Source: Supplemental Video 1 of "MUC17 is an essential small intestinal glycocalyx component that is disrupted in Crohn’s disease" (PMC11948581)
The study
The authors ask what the membrane mucin MUC17 and the surface glycocalyx do at the apical surface of small intestinal enterocytes, using ileal biopsies from patients with Crohn's disease (CD) and from non-IBD controls, and a mouse lacking Muc17 in the intestinal epithelium.

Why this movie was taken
It shows the ex vivo glycocalyx permeability assay on noninflamed terminal ileum biopsies. After a title card there are two panels: non-IBD on the left, CD on the right. White is CellMask, a plasma membrane stain marking the brush border; green is live E. coli expressing GFP. The tissue was stained, fixed, then incubated with bacteria for 20 min before confocal time-lapse imaging (20x water objective, frame time 20.39 s, about 6 min). Yellow arrowheads are the authors' marks for contact between bacteria and brush border. A clock is printed under each panel. Scale bar 10 µm.

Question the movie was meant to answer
Where are the bacteria relative to the brush border over time, and does this differ between the two biopsies?

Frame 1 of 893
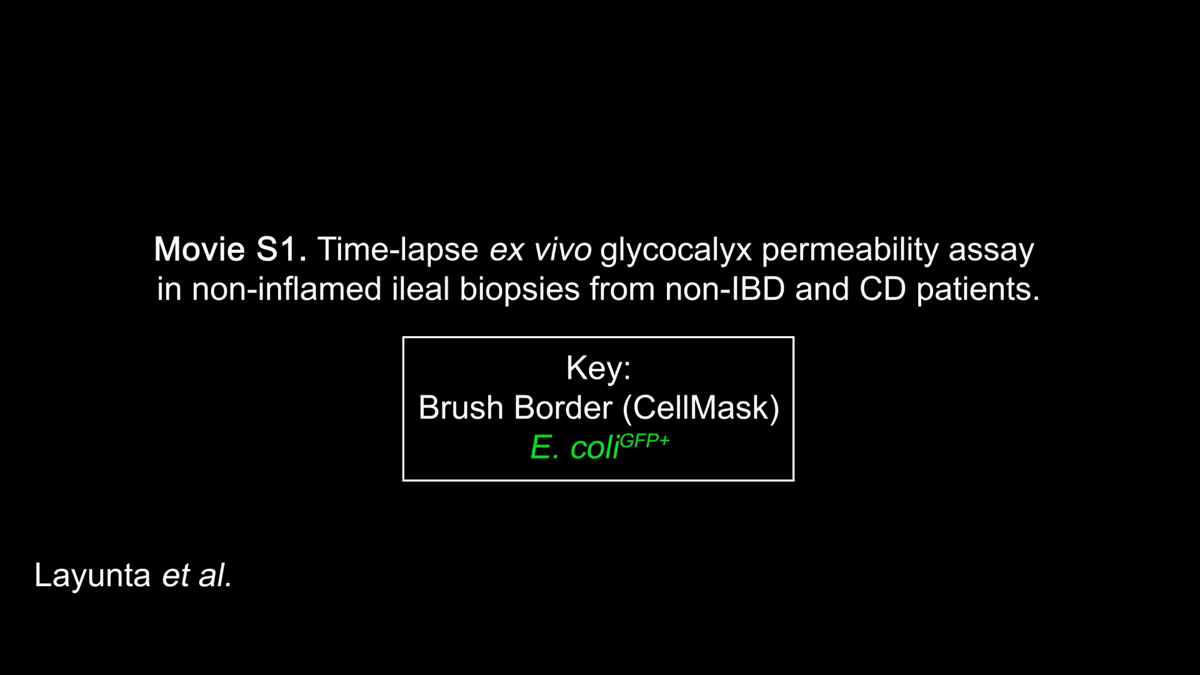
The system is the apical surface of ileal enterocytes, the absorptive cells that meet the gut contents. Each cell packs its apical membrane into microvilli, the brush border, and membrane mucins anchored at the microvillar tips extend heavily glycosylated domains outward as a glycocalyx. MUC17 is a major mucin of this layer in the small intestine. From other work, the glycocalyx lets nutrients reach the membrane while holding off particles as large as bacteria, and it matters especially in the ileum, where the secreted mucus above is loose and penetrable.

The assay asks whether that last layer still excludes bacteria. CellMask marks the membrane but not the glycocalyx, so the barrier must be inferred from any gap between the brush border and the live E. coli expressing GFP. Because the tissue was fixed, the enterocytes cannot secrete mucus, remodel microvilli or take up bacteria actively; changes over the six minutes should come from bacterial swimming, diffusion, drift or attachment against a preset surface. Noninflamed biopsies make active inflammation a less likely cause of any difference.

No tissue or bacteria are visible yet, only the title card and key, so the state of either barrier remains unknown.

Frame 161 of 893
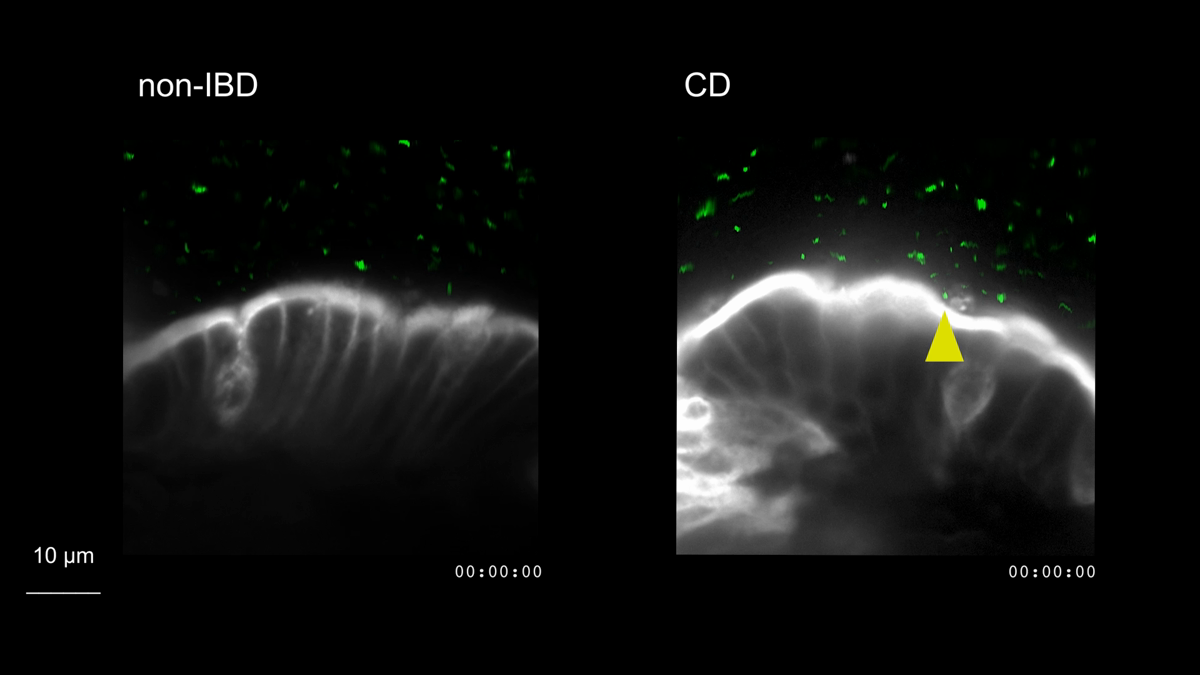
The non-IBD enterocytes begin the recording with E. coli held off their brush border, while in the CD biopsy at least one bacterium has already reached it. Both epithelia keep columnar cells under a continuous apical membrane, so the CD contact needs no gross break in the cell sheet. Over the non-IBD surface the nearest bacteria remain roughly 2–3 µm away. In CD several lie close, and the marked cell touches the border in a dip beside membrane-stained material, perhaps shed debris or mucus that could trap it.

Because bacteria had 20 minutes to explore the surface, this starting difference fits a more permeable CD glycocalyx, but one time point cannot separate attachment from a passing encounter. Many bacteria appear smeared, probably because they moved during the slow scan. The brighter CD CellMask signal does not show a thicker brush border, and its glare could hide a narrow gap. Cup-shaped cells in both sheets are probably goblet cells, so residual mucus could also affect access.

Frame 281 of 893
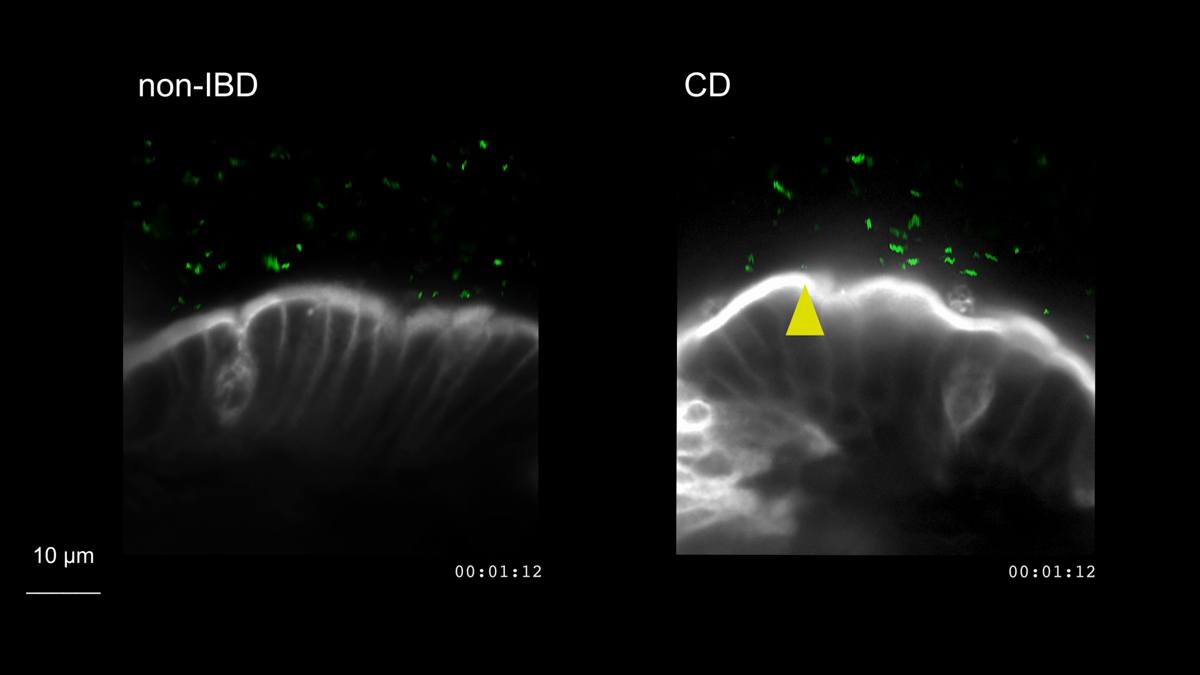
The CD brush border keeps admitting bacteria to its surface at scattered places, while the non-IBD border lets them near without a marked contact. In CD the first contact, beside the stained debris in the dip, is gone by the next scan at 0:18. Others appear on both flanks, three are marked from 0:36, and from 0:54 one reaches the crest, where a faint signal remains in the following scan at 1:12. The crest and the flank beyond the dip are smooth, so debris trapping cannot explain every contact. The opposite flank, however, carries a second, fainter stained cluster, and the bacterium marked there at 0:54 hangs over it about 2.5 µm from the brush border.

Some sites stay occupied across successive scans, but bacteria do not build up. This fits brief or weak contact with a locally penetrable glycocalyx better than firm adhesion, though separate bacteria could be revisiting the same spots or leaving the focal plane.

The non-IBD cells are not short of visitors. By 1:12 three bacteria lie 1.2–1.4 µm above the uneven stretch. Another occupies almost the same place in every scan, over the enterocytes beside the notch, about 2 µm off at first and mostly 1–2 µm off from 0:36. The enterocyte glycocalyx is about 1 µm thick (PMC12172626), so that cell may be resting on or caught in the layer rather than swimming. One biopsy per group leaves the link to MUC17 an inference.

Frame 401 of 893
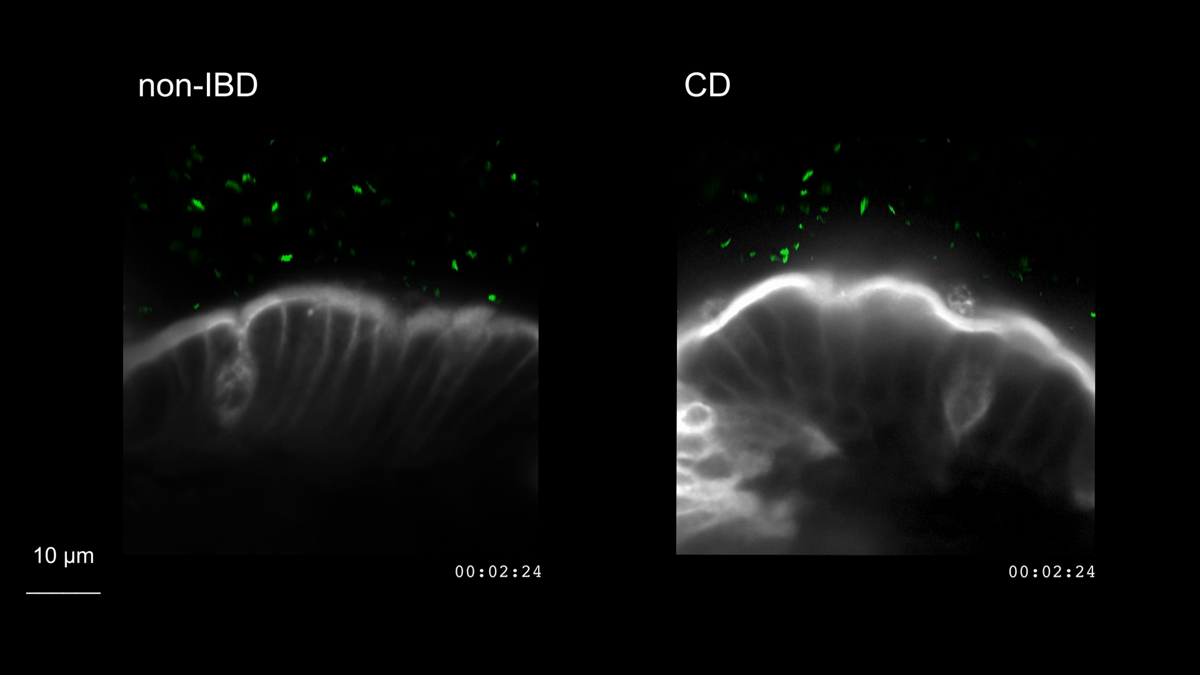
The CD surface keeps meeting bacteria, but the non-IBD barrier now proves imperfect too. In CD, four contacts are marked at 1:36, three in the next scan and two at 2:12, recurring at the crest and the flank beside the fainter stained cluster. At 2:24 neither panel has a mark, and the nearest bacteria over the CD crest lie about 1.5 µm off. This turnover suggests that E. coli approach and leave a penetrable surface rather than firmly adhere, although cells may also leave the focal plane.

The non-IBD border receives one mark per scan from 1:36 to 2:12, all on its uneven stretch. Local glycocalyx thinning or an obliquely sectioned surface could explain that clustering. The marks also miss some approaches there: at 1:49 a bright bacterium sits within about 0.5 µm of the membrane, and at 2:24 another is about 0.7 µm off, neither marked. The bacterium beside the notch stays in place, about 1–1.5 µm out, while its neighbours change.

The difference therefore looks like frequency of close approach, and the marks are an uneven guide to it. The CD crest mark at 2:12 sits below bacteria still 1–2 µm from the bright membrane, one flank mark at 1:36 has no bacterium over it, and neither does the non-IBD mark at 2:12.

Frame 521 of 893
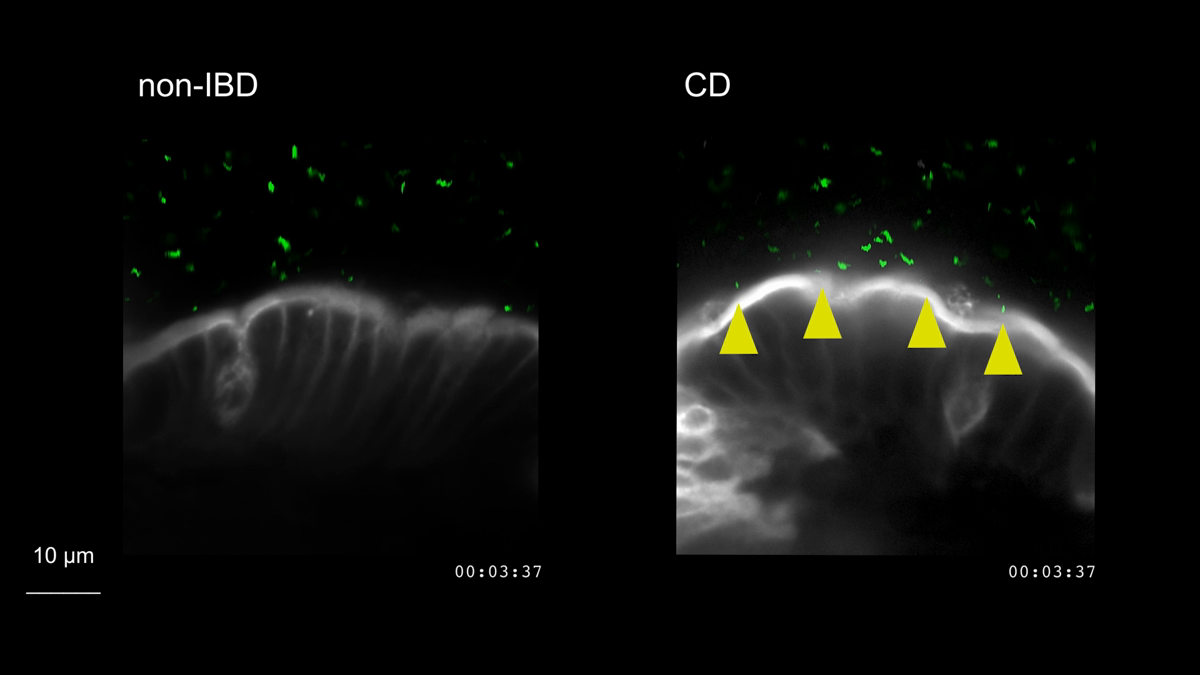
The CD surface continues to receive bacteria at many sites, while marked access to the non-IBD surface narrows to one spot and then stops. After the lull at 2:24, marked CD contacts run four at 2:49, two at 3:01 and four at 3:25 and 3:37, spread over both flanks and the crest. Bacteria still do not accumulate, so repeated encounters with a permissive surface remain likelier than firm adhesion.

The real CD swing is larger than the marks suggest. The scans at 3:25 and 3:37 are different, yet their four arrowheads stand in identical places. At 3:25 only the one beside the dip has a bacterium within about 2 µm; at 3:37 all four have some signal within that distance, three of them within 1 µm. The surface was therefore less occupied at 3:25 than its marks imply. At 3:37 a further group over the crest comes to roughly 1 µm, unmarked.

The non-IBD marks at 2:49 and 3:01 fall in the notch above the probable goblet cell, but only the second has a bacterium visible there, and it is faint. Goblet cell apices probably carry a thinner brush border than enterocytes, so this could be a local weak point, on very little evidence. It also shows that marked non-IBD access is not confined to the uneven stretch. At 3:37 one unmarked bacterium lies about 0.5 µm above that stretch, and the long-staying cell beside the notch is under 1 µm off and has become brighter.

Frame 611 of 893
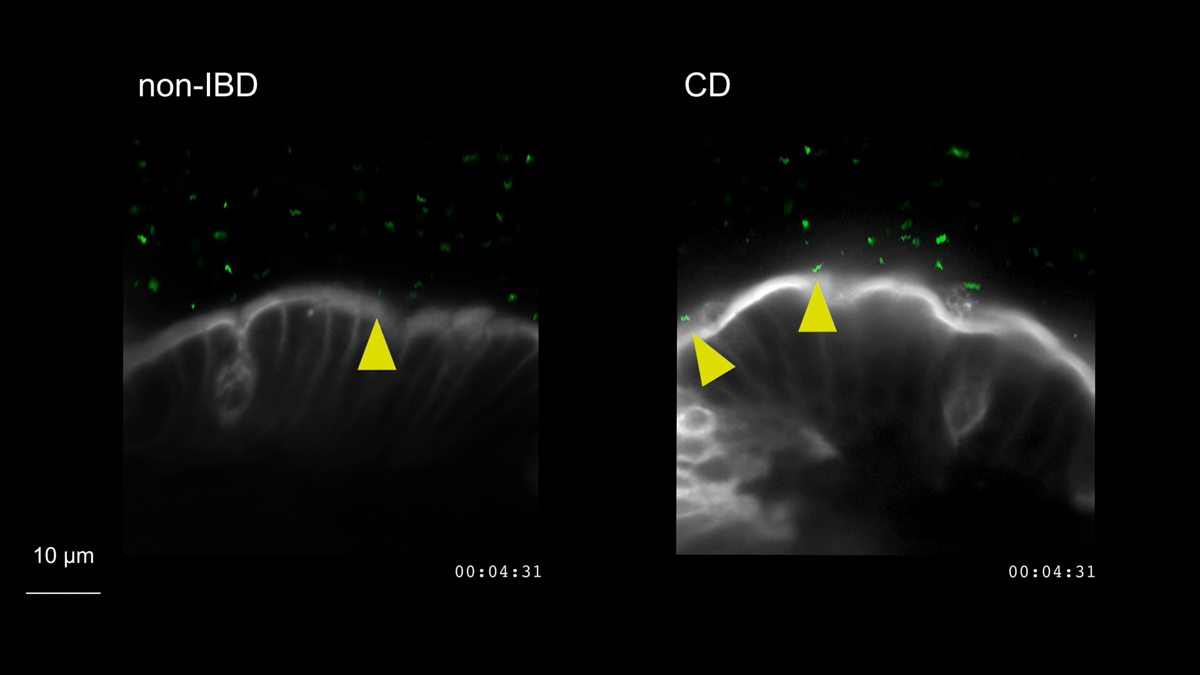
The CD surface is still reached more often than the non-IBD one, but contacts fall off and partly return. Marked CD contacts go from five at 3:55 to one at 4:13 and two at 4:31; non-IBD contacts go from two to none to one. The CD crest site empties and is then reoccupied, which fits reversible encounters. At 4:13 the crest is not deserted, since several bacteria wait about 1–1.5 µm above it. Because the tissue is fixed, this swing probably reflects which bacteria swim past or cross the focal plane rather than a barrier that closes and reopens.

One 3:55 CD mark points at the membrane-stained debris, with no bacterium distinguishable there, so trapping is possible but not shown. The other crest and flank marks lie under visible bacteria, most of them closer than 1 µm, where glare blurs true contact.

Non-IBD contacts now fall on the far shoulder of the smooth dome, about 0.4–1.3 µm from the membrane, so access had not stopped and is not limited to the notch or uneven stretch. A further bacterium at 3:55 comes within about 0.5 µm of the uneven stretch without a mark. The long-staying cell beside the notch remains 1–1.5 µm out through all three scans. It fits something lodged at the outer edge of the glycocalyx, a kind of persistence no CD site shows.

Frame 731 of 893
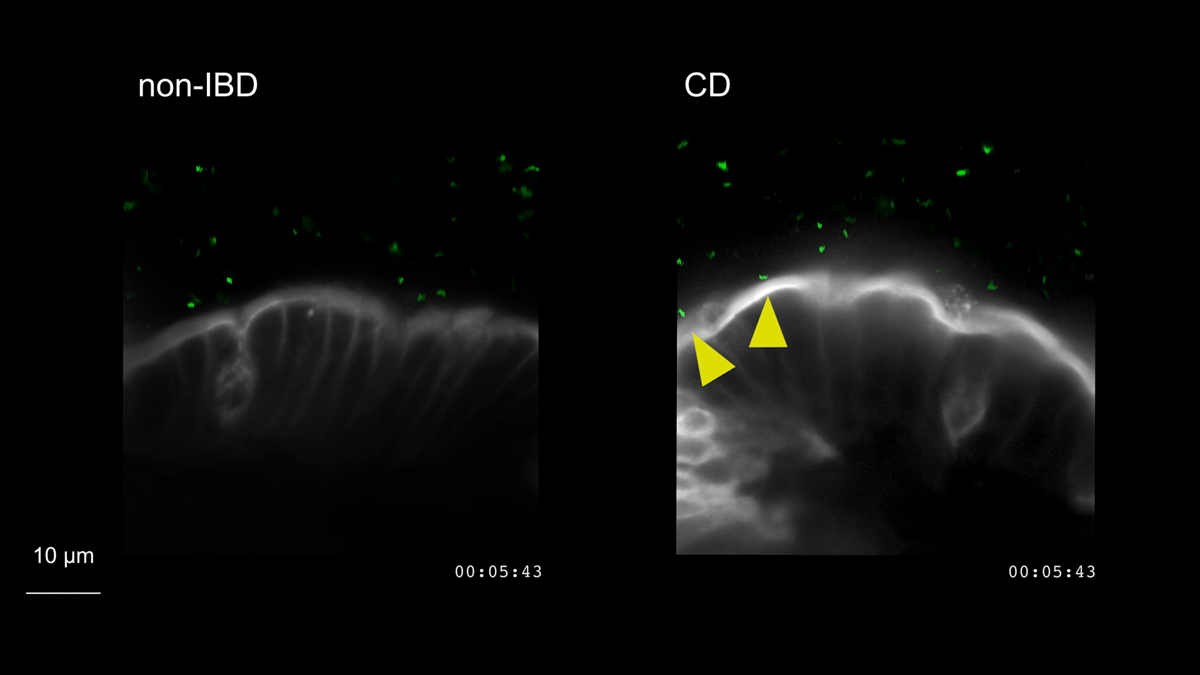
The CD surface keeps exchanging bacteria and briefly empties, while the non-IBD surface is approached but rarely marked as touched. Marked CD contacts run three at 4:55, three at 5:07, one at 5:31 and two at 5:43. The three marks at 5:07 stand exactly where they did at 4:55, yet no bacterium remains within about 2 µm of the membrane at any of them, including the pair that had sat over the crest. Access then resumes with a faint cell beyond the dip at 5:31 and a new one on the flank just below the crest at 5:43. The permissive area is broad and encounters still look reversible.

The non-IBD border has one mark, at 5:07 on its smooth dome, where a bacterium comes within about 0.5 µm, so ordinary enterocyte surface can be reached too. At 5:31 another lies about 0.8 µm above the same dome, unmarked. At 5:43 the nearest bacteria are 1.3–1.6 µm off, consistent with a glycocalyx that usually holds them back. The long-staying cell beside the notch is among them, now the brightest it has been.

The marks therefore overstate the contrast. At 5:07 the non-IBD surface was the more closely approached one, and the CD cell marked at the outer flank at 5:43 stands in haze 2 µm or more from the bright membrane. Frequency of close approach, rather than proven membrane contact, remains the safer reading.

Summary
Ileal enterocytes meet the gut contents through a brush border whose membrane mucins, MUC17 among them, form a glycocalyx about 1 µm thick (PMC12172626) thought to hold bacteria off the membrane. The tissue is fixed, so it presents a preset surface on which only the bacteria move. At the start, the nearest E. coli stood about 2–3 µm from the non-IBD brush border, while one marked cell already touched the CD border. By 0:36 three CD contacts were marked, on both flanks; one reached the crest at 0:54. Non-IBD marks appeared from 1:36, usually singly, with at most two at 3:55. CD marks usually numbered one to five, but vanished at 2:24 and fell to one at 4:13. At 5:07 three were still drawn although no bacterium remained near them. CD sites emptied and refilled without build-up through the last scan, at 5:43. That fits repeated, reversible encounters with a more penetrable CD surface better than firm adhesion, although single-plane imaging cannot show whether bacteria detached or left focus. One non-IBD bacterium behaved differently, staying 1–2 µm off the same enterocytes throughout.

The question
Partly answered. Over 20 scans the authors mark 49 contacts in CD and 9 in non-IBD, but several arrowheads have no bacterium beside them and several close non-IBD approaches are unmarked. Counted the same way in both panels, leaving out the long-staying cell, bacteria are seen within 1 µm of the brush border 40 times in CD and 15 times in non-IBD. Between 1 and 2 µm the counts are alike (39 and 37), as are total bacteria seen (564 and 578) and length of border (about 63 and 60 µm). The CD excess therefore lies mainly in the last micrometre, the depth of the glycocalyx. Its size is uncertain, about 1.5 to 2.7 fold depending on where the membrane edge is placed in the CD glare, and the same cell may be counted in successive scans. Frame 281 (1:12) shows the contrast: one CD crest mark, none in non-IBD. Frame 731 (5:43) shows two CD marks and none in non-IBD. Frame 401 (2:24) has no marks, yet a non-IBD bacterium lies about 0.7 µm off. Frame 611 (4:31) has one non-IBD contact against two CD. The difference is one of frequency. One biopsy per group and an unstained glycocalyx leave disease association and MUC17's role untested here.

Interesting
1. One bacterium stays over the non-IBD enterocytes beside the notch in all 20 scans, mostly 1–1.5 µm from the membrane, and its GFP signal grows several fold; no other site in either panel stays occupied beyond about five scans. It may be lodged in the outer glycocalyx or residual mucus while drifting into focus. Confident that it stays, unsure what holds it; image in depth with a lectin or MUC17 stain. If the glycocalyx holds it, the barrier can retain bacteria as well as repel them.

2. The CD surface holds two membrane-stained clusters, one in its dip and a fainter one on the opposite flank, while bacteria beside them come and go. They could be shed membrane, cell remnants or mucus, and several contact marks lie next to them. Their persistence is clear, their identity is not; stain for MUC2, brush-border proteins and DNA, or examine by electron microscopy.

3. Many bacteria, especially in CD at 1:12, appear as similar zigzags. Freely swimming E. coli would usually travel far during a slow scan, so these cells may be slow, hindered by residual mucus or shaken by shared movement; the CD membrane edge itself looks slightly serrated in the scan at 1:49. Moderately sure they move during scanning, unsure why; compare nonmotile mutants and inert beads with faster volumetric imaging. This would show whether contact needs active swimming.

